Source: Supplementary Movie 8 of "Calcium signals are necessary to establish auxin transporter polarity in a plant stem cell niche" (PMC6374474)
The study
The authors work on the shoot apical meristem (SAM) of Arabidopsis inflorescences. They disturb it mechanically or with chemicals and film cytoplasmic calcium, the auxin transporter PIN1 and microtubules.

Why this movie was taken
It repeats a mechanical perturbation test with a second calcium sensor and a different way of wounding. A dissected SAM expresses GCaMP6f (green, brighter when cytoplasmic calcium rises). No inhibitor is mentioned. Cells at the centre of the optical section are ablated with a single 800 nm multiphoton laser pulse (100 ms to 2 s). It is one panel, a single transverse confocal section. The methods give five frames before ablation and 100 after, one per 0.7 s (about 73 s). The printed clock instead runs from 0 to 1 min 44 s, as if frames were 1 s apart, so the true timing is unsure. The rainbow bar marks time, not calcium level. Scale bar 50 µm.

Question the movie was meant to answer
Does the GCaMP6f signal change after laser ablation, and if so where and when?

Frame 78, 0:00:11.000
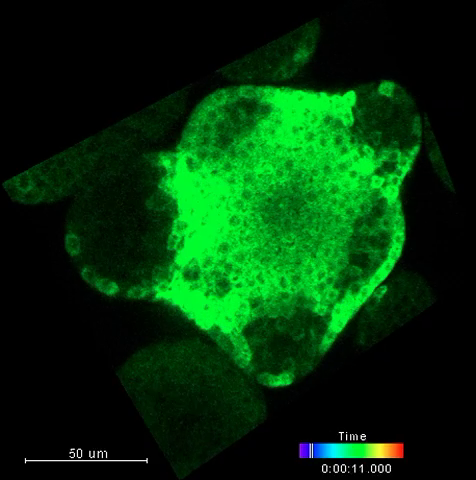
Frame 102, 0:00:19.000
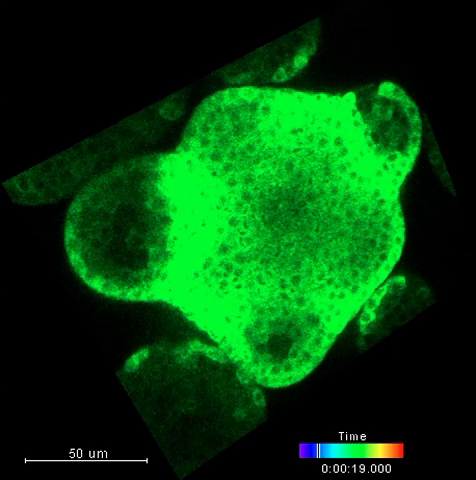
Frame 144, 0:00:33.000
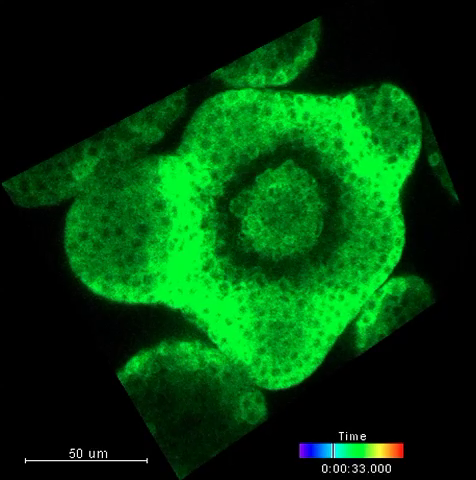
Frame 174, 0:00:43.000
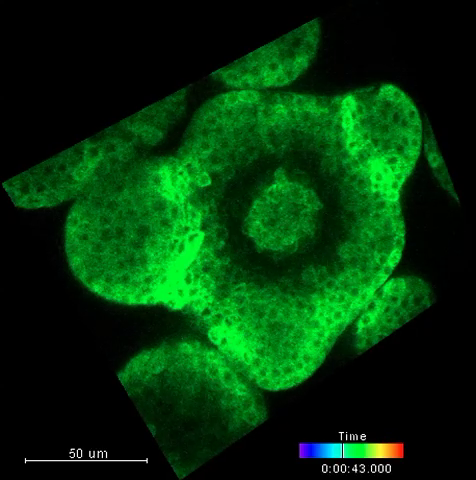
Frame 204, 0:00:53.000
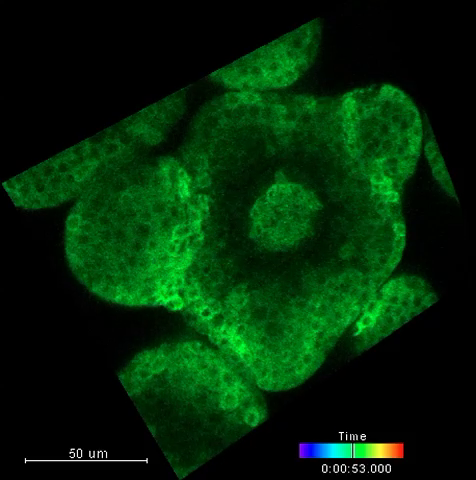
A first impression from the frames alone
Recovery starts in a ring, with a sharp cell-by-cell inner edge and a graded outer edge. Seen: the first tissue to clear is neither the wound centre nor the periphery but an annulus, appearing from about 22 to 26 s. Its inner edge is scalloped by whole cells and stays sharp as the island shrinks from about 38 to 28 µm. Its outer edge blurs outward. Simple recovery in order of response would clear the centre first. Inference: two cell states may exist, a transient response outside and a sustained one inside, with each cell switching as a unit. The sustained state could come from membrane damage, continued ligand exposure or lasting turgor mismatch. The notes report a similar ring after pipette wounding with R-GECO1, so sensor and laser alone are unlikely causes.

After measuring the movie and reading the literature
Wounded meristem calcium clears first in a ring
In one movie of a laser-wounded plant shoot tip, the calcium signal fades first in a ring about 23 micrometres from the centre while cells nearer the wound stay bright longest, a pattern the paper already reports after pipette wounding; the delay looks graded toward the wound, but two separate cell types are not ruled out.

The tests that would identify a cause are missing: the laser movie has no permeability dye, no calcium-insensitive marker and one pulse setting. The fit needed to tell a cell-by-cell switch from a ramp was not run. What follows describes one laser-wounded meristem, with two pipette movies as comparison.

After ablation at the centre, calcium rises across almost the whole section. Recovery then begins in a ring. Decay to half of peak is earliest about 23 µm out, 22 source images after the pulse, and later on both sides. All 23 automatic cell regions at 18-25 µm reach half; of 28 nearer ones, 22 do so later and 6 never do. The inner edge is narrower than the outer, 3.4-6.2 against 10-14.5 µm. But near the ring the average timing gradient and the decay rate are similar on both sides, so the asymmetry should not be overstated. The island shrinks from about 37 to 28 µm. Saturation and drift do not explain the ring.

The pattern recurs in 2 of 5 other movies opened, both R-GECO1 after pipette contact: a band 13-20 µm from the site clears at 25-26 s while nearer cells stay bright. Its membrane marker holds steady in Movie 7 but falls by 11-20% in Movie 9. No ring was seen in Movie 10, which was not measured. The band follows an off-centre wound, against dome geometry.

The reader's inference is partly supported. Cells near the wound do respond longer. Two states with unit switching are not shown: decay slows gradually inward, from 8 to 28 images. Against my graded reading, cell levels are two-peaked midway, and the correlation of late with slow decay (0.88, 34 cells) is partly built in. I put the graded description at about 65%. Torn membranes would fit the instant bright patch and its match to ring shape, but the patch is larger than the ring. A diffusing ligand is also possible. Neither was tested.

The paper already reports the core: a dark crescent between site and wave front at 23 ± 3 s, closest cells last (n=34), in the text, Fig. 3e-f, Supplementary Table 1 and Supplementary Fig. 11c. It calls the laser response similar. Supplementary Fig. 7 was not opened as an image. What remains is kinetic detail from one movie. This is a confirmed observation already in the source paper, of low interest.

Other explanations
1. Two discrete cell states switching as units. For: narrow scalloped inner edge, two-peaked cell levels. Against: fall times and rates change gradually with distance. Not excluded, since no step fit was run and the centre is blurred. About 25%.
2. Zone of torn membranes. For: instant brightness out to about 29 µm, as around laser wounds in fly; ring radius follows that first patch by angle (Spearman 0.74, 24 angles). Against: the patch (median 30 µm) is larger than the ring (22 µm) and the island, so damage would have to be graded or resealed; the pattern also follows pipette withdrawal, which the authors call non-injurious, though debris is visible. No dye. About 30%.
3. Wound ligand. For: amino acids are proposed to drive plant calcium waves. Not tested here. About 20%.
4. Tissue leaving focus. Against: in Movie 7 the membrane marker in the clearing band (16.5-22.5 µm) stays at 0.98-1.10 of its start. For: in Movie 9 it falls to 0.80-0.89 at 13.5-16.5 µm, so some focus or bleaching loss is possible there, and the laser movie has no marker. About 7%.
5. Display saturation. Against: rare inside 26 µm, low-saturation patches agree. Under 3%.
6. Dome geometry or stem-cell zone. For: the laser wound is at the centre. Against: in 2 of 2 pipette movies the band follows an off-centre wound. Under 5%.

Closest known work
Nearest: PMC6374474 (source, opened in passages). Same: clear band, with wound-adjacent cells last. Left over: a closed ring after central laser ablation and rough decay kinetics per cell, from one movie.
PMC12187931 (opened in passages): Arabidopsis root laser ablation with GCaMP3; its discussion, citing earlier work, says wound calcium is highest nearest the wound and stays elevated longer. No ring in the passages read.
PMC8476025 (opened in passages): concentric damage zones around laser wounds in fly epithelium, with instant calcium entry through torn membranes. No ring-first recovery in the passages read.
PMC9586480 (opened in passages): amino-acid model of plant calcium waves. No ring in the passages read.
PMC3629559 (not opened; abstract): calcium flash around laser wounds in fly embryos.

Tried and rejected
Two-state switching: gradual fall times and rates did not support it, two-peaked levels at index 36-46 did not rule it out, and no step fit was run. Otsu thresholding of the island merged with outer tissue in early frames; replaced by a half-level threshold. First Movie 7 analysis failed because the scale bar was not found, and that run's Movie 9 numbers were cut off; redone with bar lengths and wound sites entered by hand, so distances are approximate. Calcium there is red minus green, so it depends on the membrane channel, and Movie 9 falls below its start (to about -0.4 of peak), so its fall times are biased. The clock is unresolved: 22 images is 22 s printed or about 15 s at 0.7 s, and only the printed value fits the pipette figure of 23 ± 3 s.

